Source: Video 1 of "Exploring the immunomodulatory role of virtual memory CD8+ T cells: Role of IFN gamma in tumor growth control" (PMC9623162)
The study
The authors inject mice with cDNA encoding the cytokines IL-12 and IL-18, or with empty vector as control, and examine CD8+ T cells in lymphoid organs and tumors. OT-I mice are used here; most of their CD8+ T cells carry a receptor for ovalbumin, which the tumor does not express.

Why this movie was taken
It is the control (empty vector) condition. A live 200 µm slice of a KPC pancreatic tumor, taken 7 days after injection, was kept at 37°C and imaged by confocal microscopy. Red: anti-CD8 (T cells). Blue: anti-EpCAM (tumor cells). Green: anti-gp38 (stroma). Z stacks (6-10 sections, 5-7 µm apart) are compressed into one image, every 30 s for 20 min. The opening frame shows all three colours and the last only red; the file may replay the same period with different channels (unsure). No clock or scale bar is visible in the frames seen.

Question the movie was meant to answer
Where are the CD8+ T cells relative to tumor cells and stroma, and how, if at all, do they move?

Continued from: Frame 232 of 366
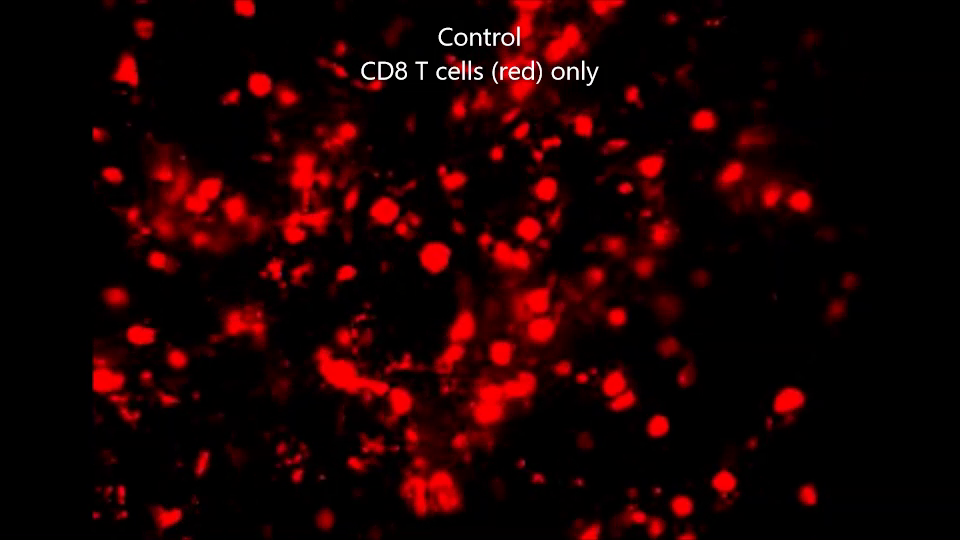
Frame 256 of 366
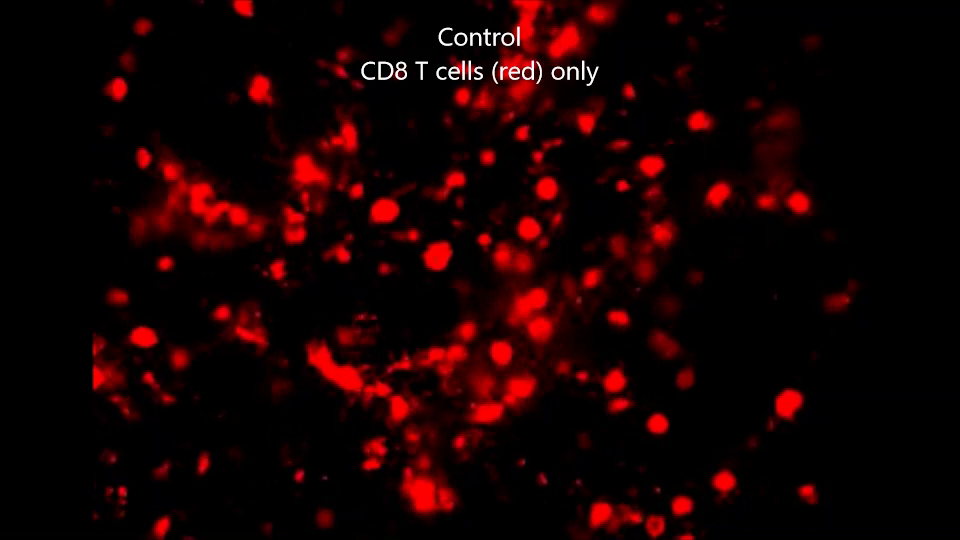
The dense CD8+ T-cell group packs together again, matching its re-closing in the three-marker version. Its brightest pair compacts into one lobed body, the cell on its stromal side draws in, and a narrow bridge then links them into a chain. Because the contact forms after the bodies approach, crawling or protrusion across the gap is likely, though overlap in depth remains possible. A small outlying T cell moves toward the group by nearly two of its own widths in uneven steps, so its crawling is intermittent.

In the neighbouring stromal cluster, a spread cell shortens, joins its partner, and the pair then narrows into a column. The loosening clump beyond yields a small round cell and an elongated body, again suggesting loosely apposed cells rather than division.

Across the field, the T cell that crept out of a dim cluster continues toward the nest area by over a cell width. A bright T cell crawls in at the field's lower edge, then rounds up beside others. One of these develops a bright rim around a dim centre, as expected for surface CD8 seen in section. The large round cells in the nest area barely travel, so motility remains uneven between individuals.

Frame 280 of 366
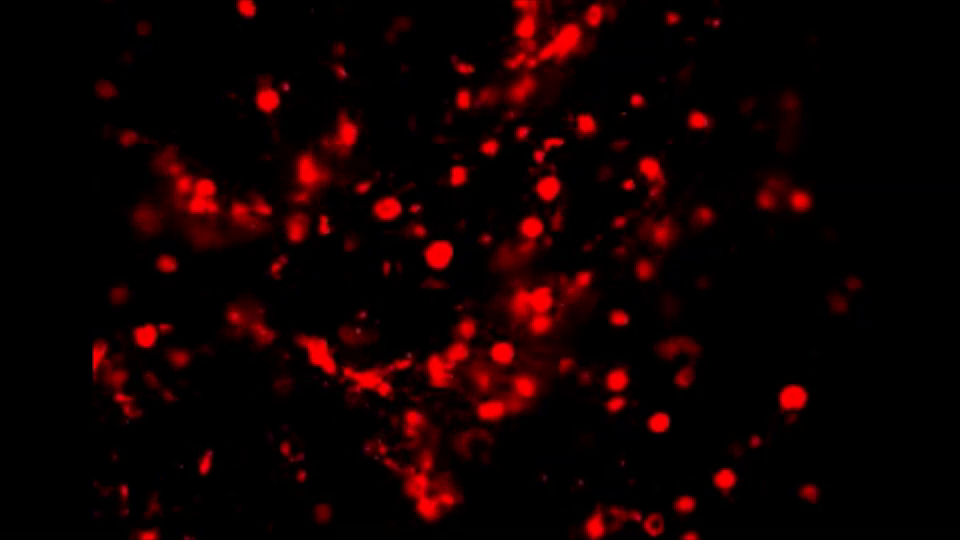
One CD8+ T cell switches from slow drift to clear crawling: a small cell in the stroma beside the dense group barely moves at first, then elongates and advances about two of its own widths before slowing alongside an oval T cell. It probably gains traction once an actin-rich front forms. A different cell beyond the group elongates, edges forward by less than its width, then rounds up; this is the stromal-fringe cell of the three-marker version, whose polarity cycle was brief.

In the dense group, the bridge thins early and the chain breaks. The brightest cells become a stacked pair and the third lies apart, again fitting weak, short-lived contacts. A continuous CD8 band elsewhere parts into two bodies, probably apposed cells.

Across the field, the T cell that has been travelling toward the nest area advances by about one and a half more widths while shrinking into a compact, dimmer body. Since its heading persists, this is sustained crawling with a change of shape or depth, and its steady course contrasts with the stop-and-go of the other two. The large round cells in the nest area stay nearly stationary.

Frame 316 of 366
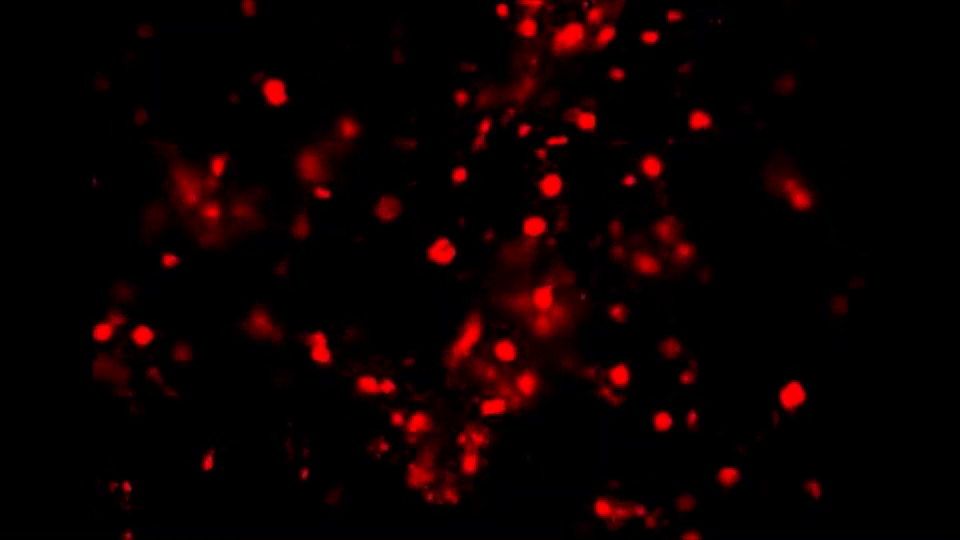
Several CD8+ T cells travel at once, replaying the longest journeys of the three-marker version. The cell crossing toward the nest passes a stationary T cell and advances about two and a half widths to the nest border. A small cell beyond the dense group stretches, trails a thin tail, breaks free and crosses about three widths of sparsely marked tissue before it blurs and fades, perhaps by changing depth. The small crawler beside the dense group continues past the oval cell toward a larger bright body. Neighbours stay put, so each cell polarizes independently.

In the lower stromal clump, a compact T cell separates and advances by nearly two of its own widths into the gap toward the mixed tumor-stroma region. It now sits just below a fainter lobed mass, so the long, narrow traveller described earlier may have been two aligned cells. Nearby, a branched CD8-positive mass loses its thin extensions and settles into a two-lobed pair, and several bodies merge into an oblique spindle, either by aligning or as one elongates.

In the dense group, one cell draws out as a spindle at the margin. Fainter specks fade widely, favouring bleaching over cell loss.

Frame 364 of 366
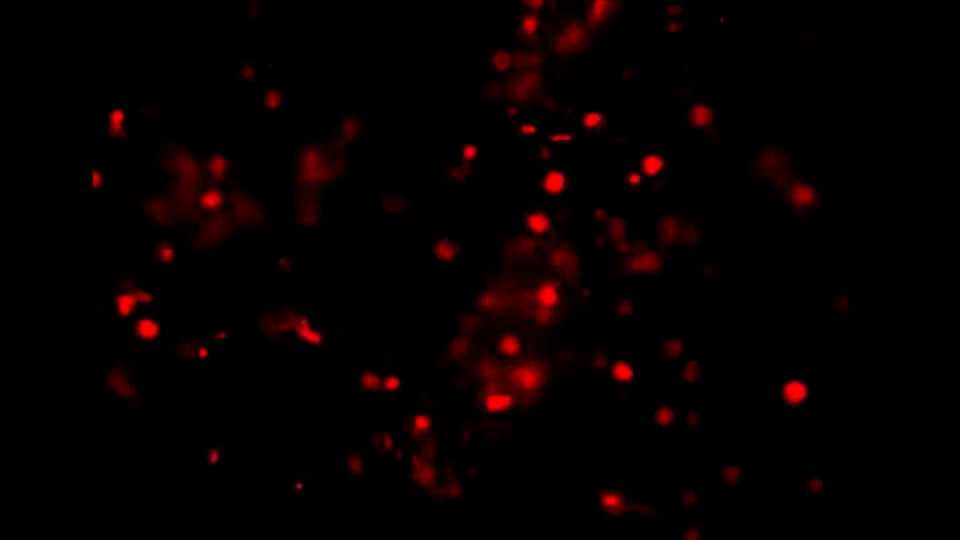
CD8+ T cells near the mixed tumor-stroma region show that a crawling cell can treat neighbours as neither anchors nor barriers. A small T cell below a stationary pair elongates, brushes past it, stretches into an oblique streak and separates on the far side, more than two cell widths from its start, before dimming. Such shape change during transit suggests actin-driven squeezing. The lower-clump traveller also continues, meeting an oblong T cell at the region's edge by mid-interval; whether it passed is unclear. The oblique spindle splits, one part creeping away, which favours aligned cells.

The long-distance crawlers mostly stop. The one that reached the nest border stays there, then shifts back by nearly its width and fades, and the small crawler by the dense group docks against a larger body. In sparsely marked tissue, a T cell appears and advances steadily, while a two-lobed one slides past its neighbour, replaying earlier journeys.

Large round cells in the nest area stay put. One stationary cell dims and rebrightens repeatedly, so small focus changes add to the steady fading. The dense group, though dim, is still there. Without boosting cytokines, motility is present but confined to a minority.

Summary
In this control slice, CD8+ T cells share a tumor with EpCAM-positive nests and a gp38-positive network, and most change shape or step locally while a few crawl far. Times assume each pass, which holds 61 CD8 images, spans the labelled 20 min (at 30 s per image it would be 30 min). The dense T-cell group packed, loosened by about 3 min (frame 28) and packed again by about 7 min (frame 67), suggesting weak, temporary contacts. One T cell crawled through the stroma above the largest nest from about 4 min (frame 37), left the stroma and reached the nest border by about 15 min (frames 136-145), some seven cell widths in all, then shifted back slightly. Two small cells near the dense group travelled about four to five widths, and one left the lower clump by about two. Another stayed at the edge of a small EpCAM patch for roughly 3-4 min (frames 46-76), then left. Large round cells around the main nest barely travelled. From frame 184, the CD8-only pass replayed the same period image for image. All markers fade smoothly, and the dense group keeps its share of the CD8 signal there, so bleaching and display, not dispersal, explain most of the late loss.

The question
The movie answers partly. CD8+ T cells lie among gp38-positive stroma, in sparsely marked tissue and in the mixed tumor-stroma region, with scattered cells over and around the largest EpCAM nest (frames 1 and 67). Much of the apparent CD8 signal on bright gp38 strands is absent from the CD8-only version, so it does not mark T cells. Most cells wobble or change shape in place, while a minority crawls one to about seven cell widths, in differing directions (frames 37-145, 85-136, 136-181; replayed in 220-328, 268-319 and 319-364). One visibly passes from stroma to the nest border, but none is seen going deeper. Compressed depth cannot separate overlap from infiltration, and fading obscures many cells. Slow resident CD8+ T cells in stroma were also seen in human tumor slices [PMC4600956]. Speeds need a scale bar, and a cytokine effect needs comparison of several slices with the IL-12/IL-18 condition.

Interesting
1. One T cell crossed gp38-positive stroma to the tumor edge while close neighbours stayed still (frames 37-145). This could reflect activation state, OT-I versus other receptors, or alternating motile phases. I am fairly sure of the journey, but not its cause. Three-dimensional tracking with a tetramer for the OT-I receptor and CD44/CD49d staining would test it.

2. T cells reached EpCAM-positive cells and then moved off: one left a small patch after a few minutes, and the nest-bound cell drew back (frames 46-124 and 136-172). Brief contact fits cells that find no antigen, but two cells and compressed depth make this a guess. Calcium imaging, and an ovalbumin-expressing tumor for comparison, would test it.

3. The dense group stays together in tissue poor in EpCAM and gp38, although its members repeatedly touch and separate. Vessels, myeloid cells or local chemokine might retain it. Persistence is fairly certain; the niche is a guess. CD31, CD11c and F4/80 staining, then chemokine-receptor blockade, would help.

4. Large round cells around the nest remain almost stationary while others crawl. They might be adhesively retained, antigen-arrested non-OT-I clones, or poorly viable. Viability dye and integrin or MHC-I blockade could distinguish these.

